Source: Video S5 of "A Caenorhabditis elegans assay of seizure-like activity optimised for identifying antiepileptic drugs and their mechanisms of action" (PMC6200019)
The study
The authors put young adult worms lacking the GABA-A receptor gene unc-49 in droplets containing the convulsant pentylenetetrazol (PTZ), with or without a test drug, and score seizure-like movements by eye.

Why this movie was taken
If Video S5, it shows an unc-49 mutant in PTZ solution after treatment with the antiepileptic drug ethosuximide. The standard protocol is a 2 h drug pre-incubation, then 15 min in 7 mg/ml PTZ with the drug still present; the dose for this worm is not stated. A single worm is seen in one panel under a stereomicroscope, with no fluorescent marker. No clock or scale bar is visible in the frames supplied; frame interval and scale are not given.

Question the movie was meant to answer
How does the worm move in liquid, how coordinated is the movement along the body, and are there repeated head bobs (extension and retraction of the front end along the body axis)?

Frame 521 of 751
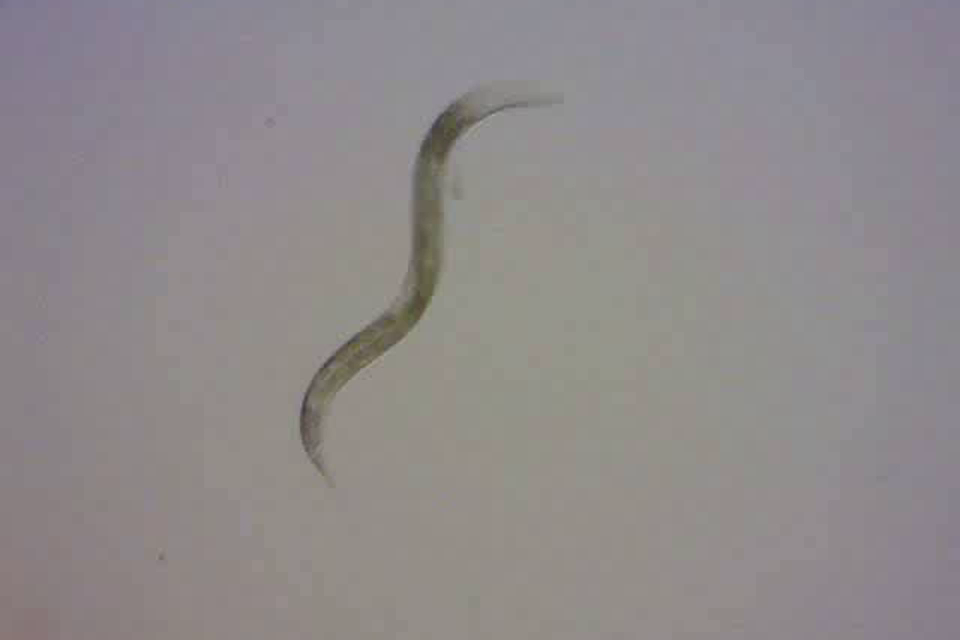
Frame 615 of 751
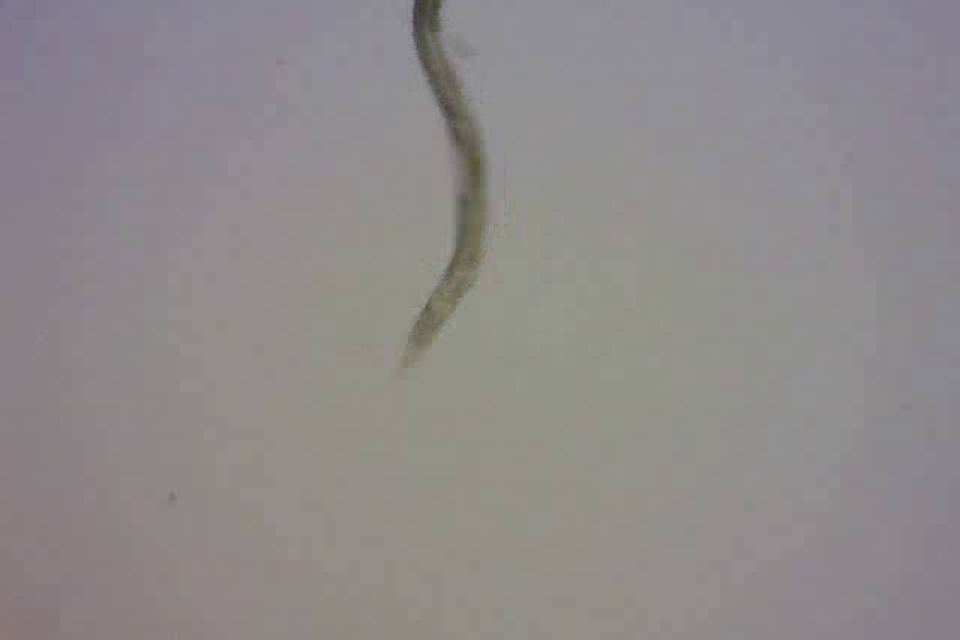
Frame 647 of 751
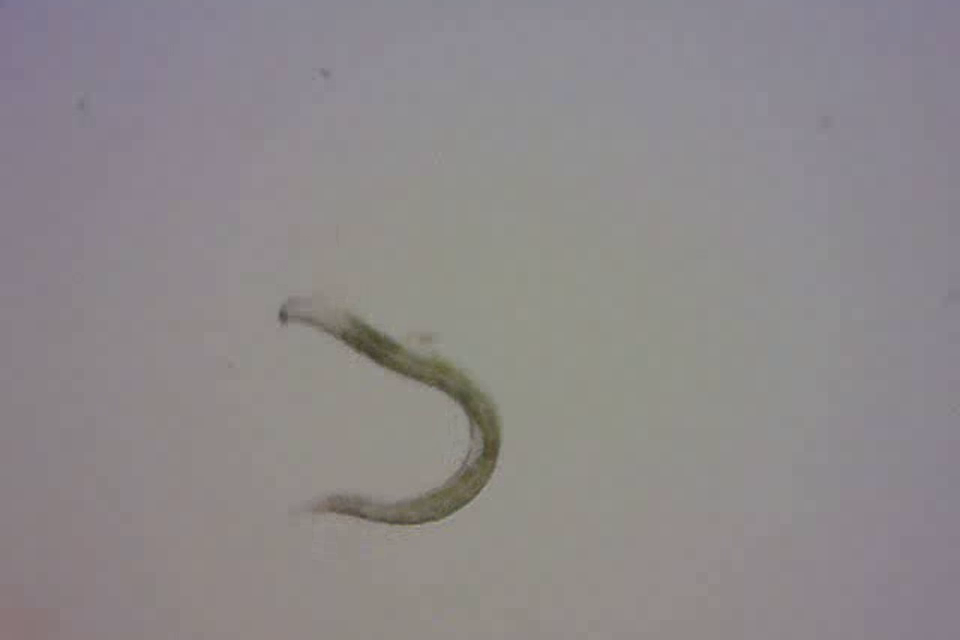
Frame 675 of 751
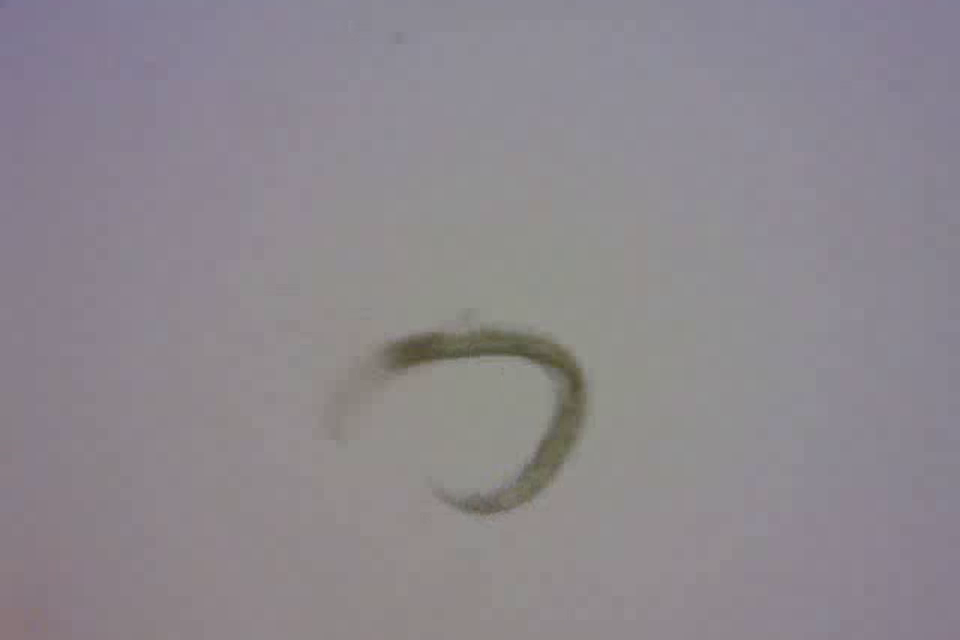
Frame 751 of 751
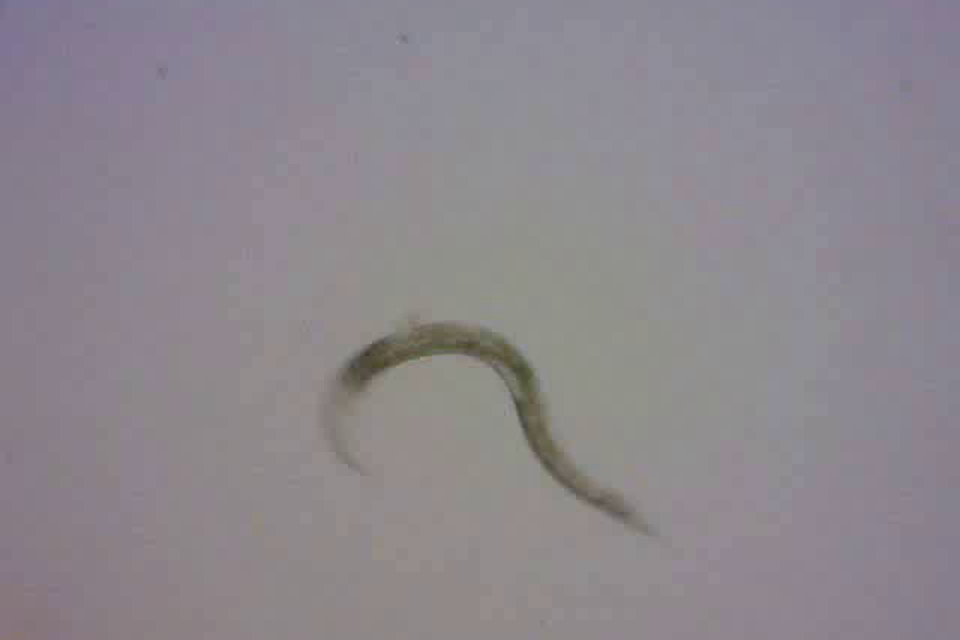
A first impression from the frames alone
The head keeps beating while the trunk holds almost the same ventral hook, as if two motor modules have come apart. Seen: frames 686 and 708 show almost the same posture. The head and front gut bend toward the lump while midbody and the tail-like half stay in a hook the other way. Between these frames the head completes a cycle (my notes give about 22-25 frames), yet the lump-side bend does not take over midbody. Similar stalls occur at 413-459 and 549-579, and complete waves return between them and at the end (751). Known: work on wild-type worms supports rhythm-generating capacity at more than one place along the body, normally coupled by stretch feedback and neural connections. Inference: this worm switches between coupled head-to-tail waves and a state in which only the head circuit cycles. A plain reading of 'irregular but coordinated' would miss this, and a thrash count based on the head would count these beats as normal swimming.

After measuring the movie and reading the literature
Swimming mutant's trunk follows its head, but one-sided
In one worm thought to be an untreated mutant lacking a GABA receptor, the trunk stays hooked to one side while the head beats both ways, but in the stretch examined the hook opens and closes with the head (3 of 3 beats) and is not frozen.

The first reader saw the head of a swimming unc-49 worm beat while the trunk seemed frozen in a hook, and proposed that two motor modules had come apart.

The hook is real; the freeze, in the named frames, is not. Stills 686 and 708 lie about one head cycle apart (median 24 frames). Between them the hook opens and closes. In 647-729 midbody stays on one side (mean -7.8, never above -3.9), yet it follows 3 of 3 head peaks and 4 of 4 troughs. Unfiltered head-midbody correlation is 0.72 at 6 frames, and whole-movie phase locking is 0.75 against a surrogate 95th percentile of 0.26.

Several results go the other way. The 549-579 stall shows no locking. Locking in 647-729 (p = 0.015) and 413-459 (p = 0.034) is uncorrected, and the wider 627-729 window is not significant (p = 0.084). Across the three stalls only 4 of 6 head peaks have a midbody peak. Midbody swing falls to 1.5-2.1 from 2.6-3.2, and per-cycle swings mildly favour two groups (10 low, 19 high). The tail half is not locked to the head. So uncoupling is unsupported for 647-729 but open for 549-579 and for the tail.

What is left is a one-sided trunk: hook side in 86% of frames, 7 clear midbody reversals for 27 head cycles. The wild-type movie shows 55 midbody for 75 front-end sign changes and little bias, but blur limits it. A cca-1 worm in PTZ shows a partly similar bout, so uneven spread is not unique to unc-49. Of five other movies, three were tracked and none repeats the pattern; the unc-49 PTZ movie was not tracked.

File order suggests a different label. With mmc1 the PDF and mmc5 missing from the list, this should be the fourth video: untreated unc-49 in saline. mmc6 shows the coordinated waves expected of S5. This is inference, but no drug reading should rest on this movie.

The paper scores a thrash as a head-to-tail wave and plots unc-49 at about 11 per minute against 68. If the clip is 30 s (inference), this head makes 54-60 cycles per minute, with at most 10 of 30 beats reaching the tail half.

Seen: bias, smaller swing, shared rhythm. Untested: a GABA-A cause, active against passive bending, dorsal against ventral. Head-tail decoupling in unc-49 is already published, as is weak swimming. This is an ordinary, modestly informative single case.

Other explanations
Percentages are not mutually exclusive.

1. Two motor modules uncoupled, only the head circuit cycling. FOR: 549-579 unlocked; 627-729 not significant; tail half unlocked overall; BIC favours two groups of cycles. AGAINST: in 647-729 midbody follows 3 of 3 head peaks and 4 of 4 troughs; hook visibly moves. 10% for 647-729; open for 549-579.

2. Passive drag: the head's beating opens and closes the hook. FOR: kinematics cannot separate passive from active bending; midbody swing in the three cycles starting at 641, 663 and 687 is only 4.4-4.8. AGAINST: lag like that elsewhere in the movie. 20%, not excluded.

3. Ordinary turning or coiling bouts. FOR: S6 shows an uneven bout with unc-49 intact. AGAINST: bias covers 86% of this movie. 25% as a contributor.

4. Independent tail rhythm, as published in unc-49. FOR: tail-half spectral peak near 150 frames against about 27 at the head; no head-tail locking. AGAINST: the slow peak may be drift of the bias; the published tail rhythm is usually faster. 15%.

5. Sampling illusion: two stills one cycle apart make a moving hook look frozen. 90% as the reason for the first reader's wording.

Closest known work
Nearest: PMC5780042 (passages opened; Fouad et al. 2018). Several body regions can generate rhythm; Figure 4-figure supplement 5D is described as an unc-49 mutant with head and tail at different frequencies without neck inhibition (legend read, image not seen). Same: head-body decoupling in unc-49, the first reader's idea, already published. Differs: there the rear keeps its own rhythm; here midbody shares the head's in 647-729.

PMC7986531 (passages opened; Deng et al. 2021): unc-25, unc-46 and unc-49 mutants swim with lower frequency, amplitude and wavelength. Same: impaired unc-49 swimming. Differs: no one-sided bias or head-versus-midbody beat counts in the passages read.

PMC11296113 (passages opened): unc-49 alleles thrash less in Dent's saline; counts only.

PMC6200019 (source): counts only.

Left as new: only a description, in one worm, of a standing one-sided midbody bend with a head-rhythm ripple on it.

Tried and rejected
- Two discrete states: not settled. 10 low and 19 high swings, BIC gain about 5 for two groups, 29 cycles.
- Swing depending on mean hook position: Spearman 0.18, p = 0.34; low-pass bias against amplitude r = 0.43, not relied on.
- Clean 2:1 skipping at the tail half: intervals irregular.
- Band-passed locking alone: inflated in short windows (surrogate medians 0.5-0.9), so raw correlations and peak times were added; these have no surrogate test.
- Peak matching as proof of coupling: the 22-frame window nearly equals a cycle.
- First tracking of mmc7 failed and was redone; which end is the head there is inferred from wave direction.
- Main frames 33-37 and 605-637 excluded and interpolated; some fits at 485-495 lack the head.
- mmc8 not opened (limit of five).

